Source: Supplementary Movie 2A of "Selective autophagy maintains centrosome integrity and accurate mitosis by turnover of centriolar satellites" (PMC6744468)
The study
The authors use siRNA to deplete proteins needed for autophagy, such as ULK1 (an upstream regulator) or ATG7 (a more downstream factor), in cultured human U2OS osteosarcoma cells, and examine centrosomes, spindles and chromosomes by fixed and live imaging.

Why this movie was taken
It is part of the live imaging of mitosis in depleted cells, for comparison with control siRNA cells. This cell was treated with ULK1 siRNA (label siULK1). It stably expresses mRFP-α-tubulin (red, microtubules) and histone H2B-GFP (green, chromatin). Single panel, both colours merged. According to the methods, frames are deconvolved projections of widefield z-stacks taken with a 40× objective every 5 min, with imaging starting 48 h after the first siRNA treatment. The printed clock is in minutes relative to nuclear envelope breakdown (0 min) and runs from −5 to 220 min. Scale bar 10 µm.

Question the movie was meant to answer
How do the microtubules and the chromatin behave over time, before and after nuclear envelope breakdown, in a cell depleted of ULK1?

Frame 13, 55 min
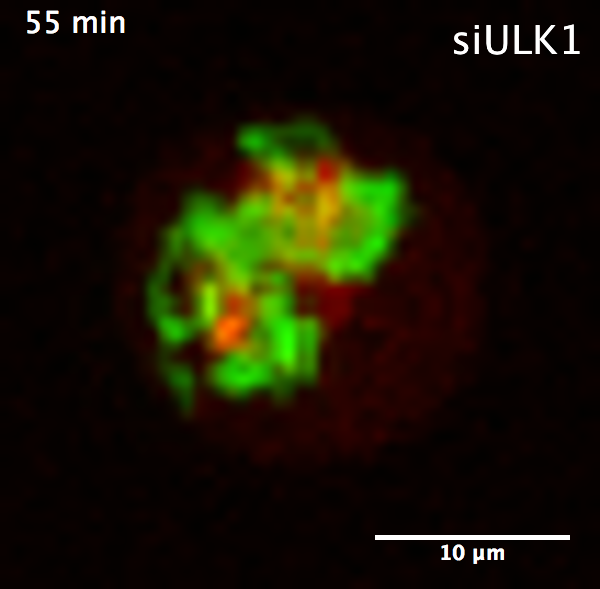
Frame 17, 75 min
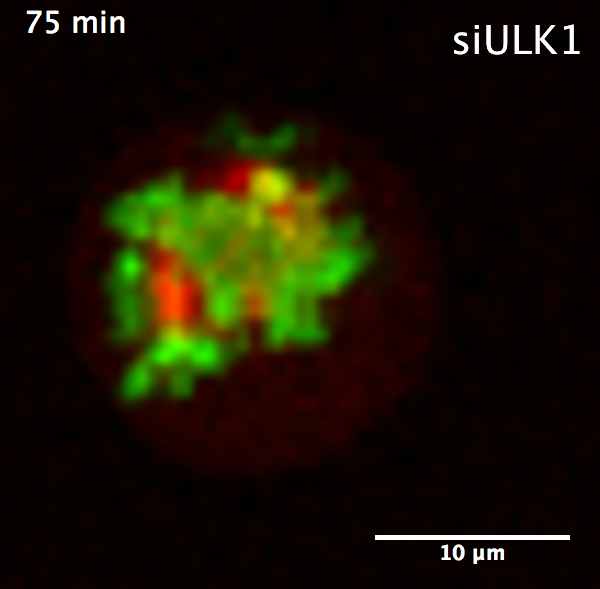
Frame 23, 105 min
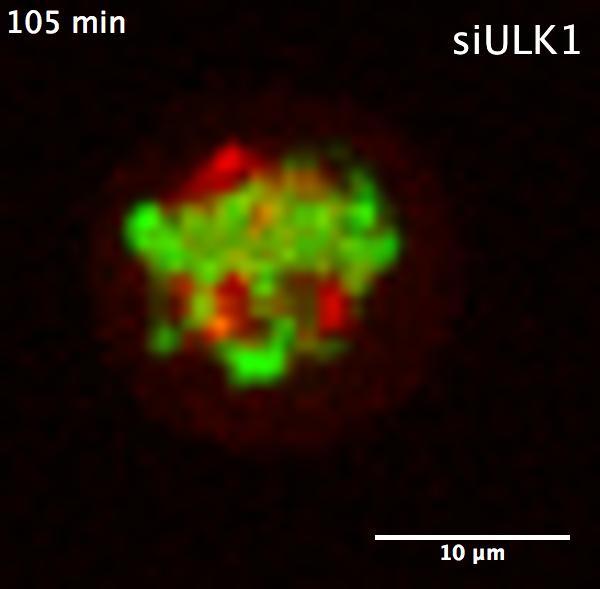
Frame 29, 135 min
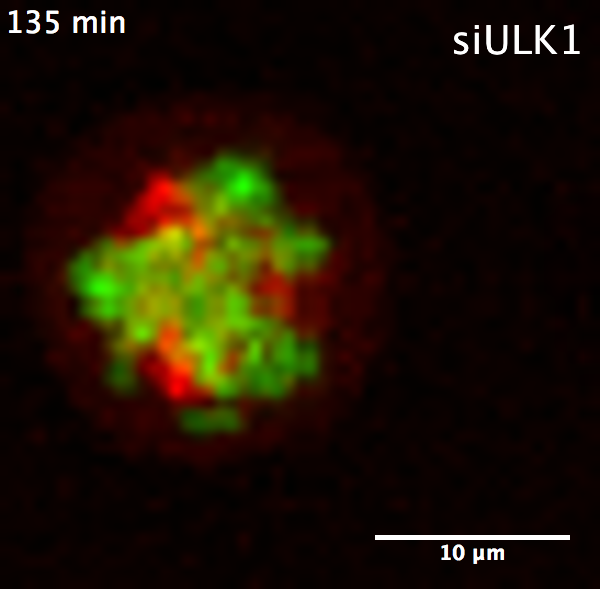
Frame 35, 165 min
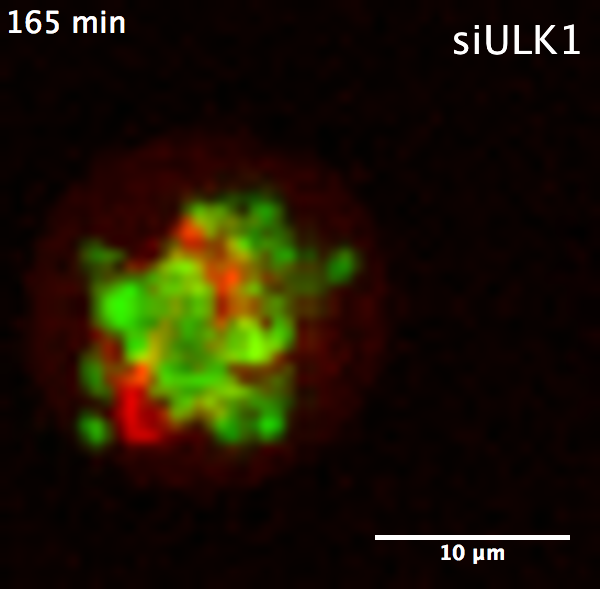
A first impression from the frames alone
A third spindle pole appears only after envelope breakdown and repeatedly brightens and fades while the lower pole stays distinct. Seen: only two foci at -5 min. The notes record a third compact tubulin focus at 35 min. It is faint at 55, strong at 65, weak at 75, compact at 105-110, strong at 130, compact at 155, scattered at 160-165 and present again at 175 min. The lower pole stays visible through the same episodes, so changes in display scaling alone do not explain them. Established: real centrosomes usually remain stable nucleation sites in mitosis, whereas acentriolar or fragmented poles depend on minus-end focusing. Inference: this may be a pericentriolar fragment or single centriole with weak anchoring, a hidden extra centrosome that keeps clustering and separating, or a stable pole moving in depth.

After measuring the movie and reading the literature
Extra spindle pole appears, its flicker is unproven
In one dividing human cell short of the autophagy protein ULK1, a third spindle pole shows up after the nucleus opens, as the authors already reported, and its modest changes in brightness cannot be told apart from changes in focus, shape and display contrast.

What would settle this could not be done: there are no raw z-stacks and no centriole or pericentriolar marker, so depth and pole identity are untested. Everything below on flicker is from one cell.

This ULK1-depleted cell enters mitosis with two compact microtubule foci and later has three. The third is seen at 35 min and again, beside the chromosomes, at 105-115, 125-130 and 155 min. A sector search found more tubulin on its side in 20 of 20 frames from 100 to 195 min. The one control cell makes a bipolar spindle and divides by 55 min; the one ATG7-depleted cell gains a third pole. The pole is real, but the paper says as much: poles fragment after breakdown and make alternative poles, and Supplementary Fig. 1B shows this very cell.

The remaining claim is that this pole repeatedly fades while the lower pole does not. Bright and dim frames do exist: third-to-lower ratio 0.53 at 75 min, 1.16 at 130, 0.58 at 135, 1.03 at 155, 0.57 at 165. Three things limit it. The sector search shrinks the effect to frame-to-frame changes of 15% against 8% and 5%. Successive values from 105 to 175 min show no persistence, so any cycle is unresolved. Between 40 and 100 min the supposed focus is mostly an arm of the upper pole, so one focus cannot be followed throughout. Frames are contrast-stretched and clipped, and the lower pole's level falls with gain, partly by construction. In fairness, neither the third focus nor the ratio significantly follows gain, so display alone is not the explanation.

Histone signal was low at the third-focus site in 14 of 15 frames from 105 to 175 min, including dim frames at 135-145 and 160. This suggests the pole usually remains when it looks weak. Sites were chosen on tubulin and no random-site null was run. The gap was missing at 165 min, and gaps tended to be weaker in dim frames (p 0.06), so real dispersal stays possible.

The likeliest account, an inference, is a weak pole made by fragmentation whose look changes with fibre focusing, spindle turning and depth. The paper's fixed-cell counts support that origin. The ATG7 third pole also varies most of its three poles, without on-off episodes. CENP-W depletion gives similar late poles in rolling spindles, and split centrioles can rejoin after mitotic delay. The part not already printed, the flicker, remains unproven.

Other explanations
Probabilities cover two separate questions.
MAIN CAUSE OF THE FADING
1. Full dispersal and refocusing of an acentriolar PCM fragment, about 20%. For: third focus changes about twice as much per frame as the others, ratio up to 2-fold, no link to gain, 165 min lacks the chromatin gap. Against: side bias 20 of 20, chromatin gap 14 of 15, smaller effect in the sector search. A dim weak pole also has higher relative noise.
2. Stable pole moving or turning in depth, about 35%. For: round cell, turning spindle, persistent gap. Against: frames are projections, so loss should be partial unless the stack misses part of the cell; projection type and z-range are not given. Not testable here.
3. Partial change in focusing of a lasting pole, about 35%. For: compact at 155, spread at 160. Against: not separable from 2.
4. Display scaling alone, about 10%. For: every frame stretched, bright pixels clipped. Against: third-focus level and third/lower ratio do not significantly follow gain.
ORIGIN OF THE POLE
5. Fragmentation, about 75% (see best explanation).
6. Hidden extra centrosome, about 15%. For: about 20% of multipolar cells in the paper. Against: two foci at -5 min.
7. Single disengaged centriole, about 5%. For: such centrioles can rejoin (PMC5474744). Against: negligible in the paper's counts.
8. Bundles of the upper pole only, about 5% overall: likely at 40-100 min, unlikely at 105-115, 125-130 and 155.

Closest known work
Nearest: PMC6744468 (source, opened): same cell, same appearance of alternative poles, with centrin counts. Left as new: only the pole's later brightness changes, n = 1 cell and not separated from imaging effects.
PMC4198083 (opened): CENP-W-depleted HeLa, live tubulin and H2B; over 40% of mitoses gain poles, with spindle rolling, and extra poles often lack centrioles. Same kind of event and the same rolling confound; different protein; no flicker in the parts read.
PMC5474744 (passages opened): mitotic delay causes PCM fragmentation and centriole disengagement; separated centrioles zip back together, clustering needs HSET. Same: reversible separation. Differs: RPE1, centrin marker, drug arrest.
PMC2719800 (passages opened): multipolar prometaphases become bipolar by pole coalescence; extra centrosomes rather than fragments.
PMC3226445 (one passage opened; abstract): Aurora-A loss fragments poles in U2OS.
PMC7282624 (passages opened): ULK1-ATG13 in cell-cycle progression; no pole flicker there.
PMC12121739 (abstract only): Myo10 and HSET, extra poles from PCM fragmentation.

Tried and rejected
2B as a repeat: rejected, pixel-identical. Display gain as sole cause: not supported; neither third-focus level nor third/lower ratio significantly follows gain. Lower pole as a clean reference: doubtful (clipping, falls with gain, part built into the division). Slow cycling: no lag-1 correlation at 105-175 min. No third pole: rejected by the clear frames and the 20 of 20 side bias. Hand-seed bias: sector search gave a smaller effect. Depth: not testable in projections. Chromatin rank against third-focus brightness (rho -0.50, p 0.06): if real, dim frames have weaker gaps, which goes against a fully persistent pole. Random-site null for the chromatin test: not run.

